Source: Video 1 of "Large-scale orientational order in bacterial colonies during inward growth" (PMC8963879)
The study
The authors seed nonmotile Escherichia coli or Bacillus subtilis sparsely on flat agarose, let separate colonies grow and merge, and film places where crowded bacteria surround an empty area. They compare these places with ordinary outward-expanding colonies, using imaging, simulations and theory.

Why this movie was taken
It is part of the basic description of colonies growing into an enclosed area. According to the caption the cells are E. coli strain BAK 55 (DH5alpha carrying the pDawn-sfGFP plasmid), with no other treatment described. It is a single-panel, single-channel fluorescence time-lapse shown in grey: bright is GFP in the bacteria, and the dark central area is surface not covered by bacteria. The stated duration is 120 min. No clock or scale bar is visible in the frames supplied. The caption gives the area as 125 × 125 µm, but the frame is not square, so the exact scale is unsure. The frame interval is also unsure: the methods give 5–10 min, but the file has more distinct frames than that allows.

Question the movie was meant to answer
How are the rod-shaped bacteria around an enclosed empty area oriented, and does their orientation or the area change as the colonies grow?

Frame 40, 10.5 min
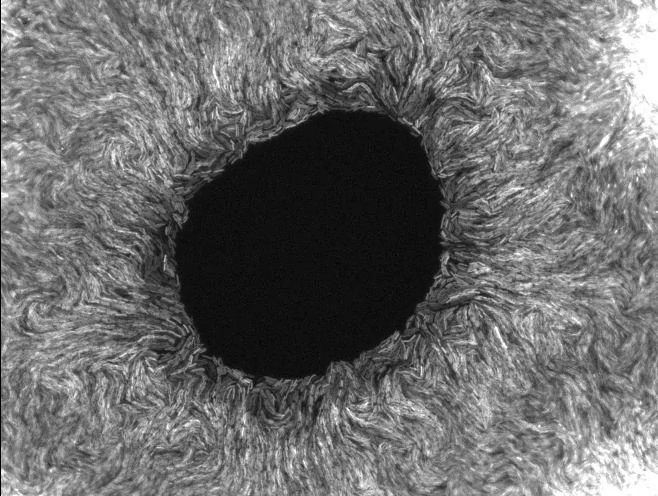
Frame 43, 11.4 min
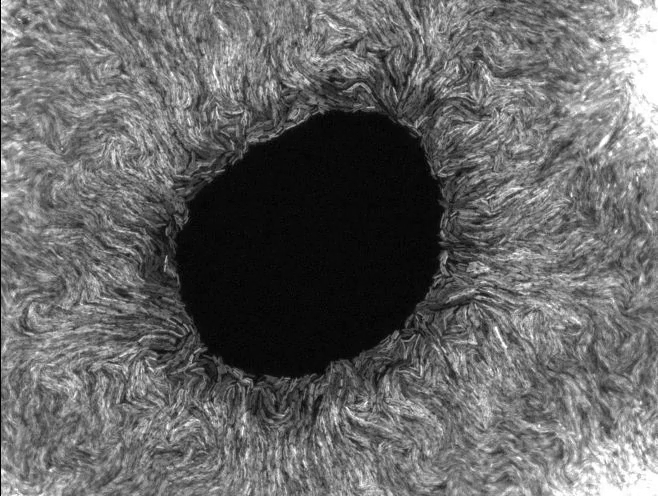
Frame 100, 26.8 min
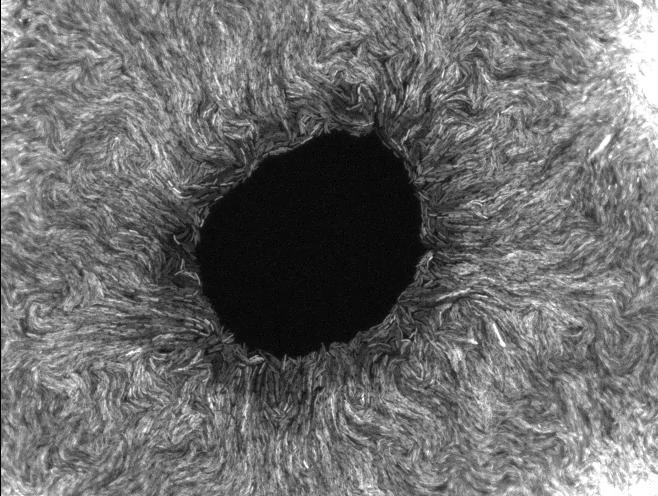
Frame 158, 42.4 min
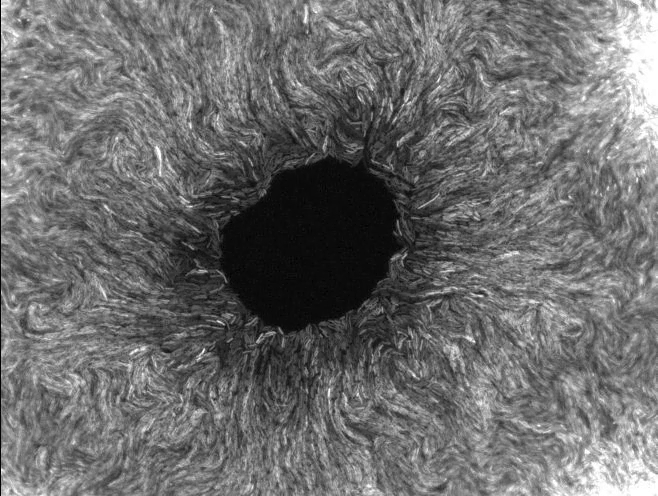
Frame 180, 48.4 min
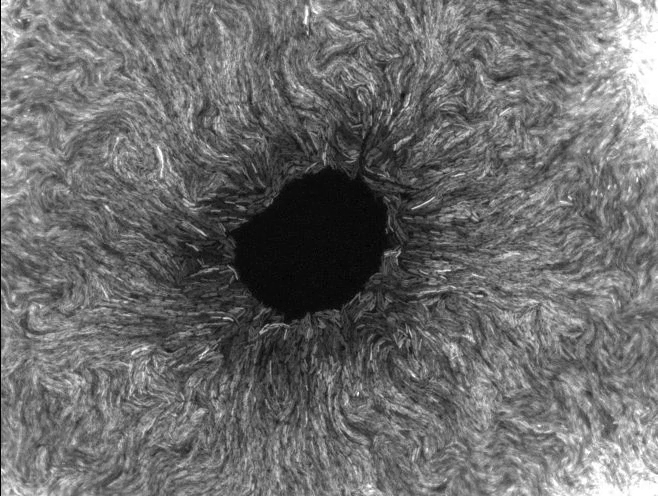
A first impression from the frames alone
Two cells become very bright, then both lose their signal within a few minutes. Frames: one bright streak is visible lower right at about 20-31 min and missing at 34.1 min. The other is strong near the right margin at 30.8 and 34.1 min and missing at 37.6 min. Surrounding texture stays in place, so the cells were not simply carried out of view. The longer-lived bright rods (left, right, upper left) stay bright for tens of minutes. Knowledge: cytoplasmic GFP leaves a cell quickly after lysis or permeabilisation, while bleaching or dilution is gradual. Inference: these may be individual lysis events, with freed material and space affecting local pressure. Alternatives are a rod on top of the layer tilting out of focus or being pushed into another layer. The earlier notes do not mention the losses.

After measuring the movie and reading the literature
Single bacteria abruptly lose GFP in a colony
Two unusually bright bacteria in a crowded colony each lose their green signal between one image and the next; 39 other such losses were counted away from the gap and 15 of all 41 left a dark slot, which fits, but does not prove, single cells bursting or becoming leaky.

What cannot be shown comes first. Lysis needs a membrane dye, phase contrast or a z-stack, and this single-channel movie has none. The one test available, a dark slot where the cell was, came out negative for both named rods.

The observation itself is real, in 2 of 2 rods. The lower-right rod drops from 248 to 111 grey levels between frames 122 and 123, the right-hand rod from 227 to 156 between frames 139 and 140 (clipped, so an underestimate). Earlier steps in the same footprints never exceeded 7 and 2. The difference images contain only the rods, so display change, drift and splicing are excluded; a single step also excludes bleaching. The first reader was wrong on one point: the rods did not suddenly light up, but were visible at the start and brightened over about 40 frames with the field.

They are the strongest of a larger set. Above 30 grey levels and more than 25 px from the gap there are 41 losses and 1 gain. Focus wander or random motion should give both. Of these 41, 15 leave a dark slot, against 3.9 expected from the same masks placed at random nearby. In one, a dark curved slot opens in a single image and narrows over many. Release of soluble GFP through a broken envelope would produce this (inference). The other 26, including both named rods, leave no slot. They may have overlapped neighbours, but may equally have tilted, lifted off or been extruded, and extrusion is a process the paper itself models. I put lysis at 0.75 for most of the 15 and 0.6 for the two rods. No neighbour collapse or halo was found at A or B, so an effect on pressure is not supported.

Cause is untested. Blue light arrests and kills E. coli on pads (PMC7193368), the nearest paper opened; per-cell lysis with GFP and propidium iodide is also known (PMC7372221). What is left is a count in one movie. Repetition is not established: one possible B. subtilis slot, and a detector swamped by motion in two coarse movies, where losses did not exceed gains.

The source paper cites this movie only for alignment, and none of the passages or nine figures and supplements opened mentions these losses. Most likely this is ordinary sporadic or light-induced death. Propidium iodide, z-stacks and an excitation dose series would decide.

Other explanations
1. Sudden tilt, extrusion or shift to another layer, or detachment of a rod lying on top: 0.35 for A and B, 0.2 for the slot-leaving events. For: neither leaves a dark slot, B leaves a bright patch, second-layer regions lie at the right, and the paper models extrusion and multilayering (Figs 4, 5). Extrusion could also leave a slot. Against: no gradual defocus, no end-on bright dot at A, no displaced copy, almost no matching gains.
2. Bleaching or dilution (<0.02): single-image steps; slow field fade after frame 200 shows what gradual loss looks like.
3. Display change, spliced frame, drift, compression (<0.02): change confined to the rod, at different images, shift at most 0.4 px.
4. Sideways movement (<0.03 for A and B): no bright copy nearby. Signal summed over the rod and 8 px around it falls in all 41, but it also changes in 6 of 6 gains, so that test does not discriminate. One edge loss of 47 had conserved signal, i.e. was motion.

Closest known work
Nearest opened: PMC7193368. E. coli (DH5alpha or BL21) on agarose pads stop growing, and most die, after fifteen 1 s blue (445 nm) exposures. Same: host, pads, repeated blue-range excitation. Differs: CFP light, scored by growth and transparency, not one-step GFP loss in a dense layer.
PMC7372221 (opened, passages): E. coli self-lysis followed per cell with GFP and propidium iodide. Differs: colicin-driven, with a membrane dye.
PMC10865782 (abstract only): lambda lysis is sudden and leaves a rod-shaped ghost. Differs: phage.
PMC4834629 (abstract only): explosive lysis of a subpopulation in P. aeruginosa biofilm.
PMC4353708 (abstract only; text searches empty): colicin release and lysis.
Left as new: only the count in this movie, 41 abrupt losses away from the gap with 15 slots.

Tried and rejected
Collapse of neighbours at A and B: not found. Halo: none at 1-5 px (12). Dark slot at A and B: absent (20, 39). My first slot count (5 of 13) had no null and was weak, so it was replaced by 15 of 41 against 3.9 (39). Total-signal test for motion: does not discriminate (39). Growth arrest before loss: lengths too noisy, 29-43 px for A (12), no claim. Low-threshold detector counts (145 v 16) include motion at the gap edge, so not used. Other movies: swamped by motion (15). Distance from gap: not normalised, no claim. Searches on recA-mutant death and unstressed death rate gave nothing comparable (21, 22).

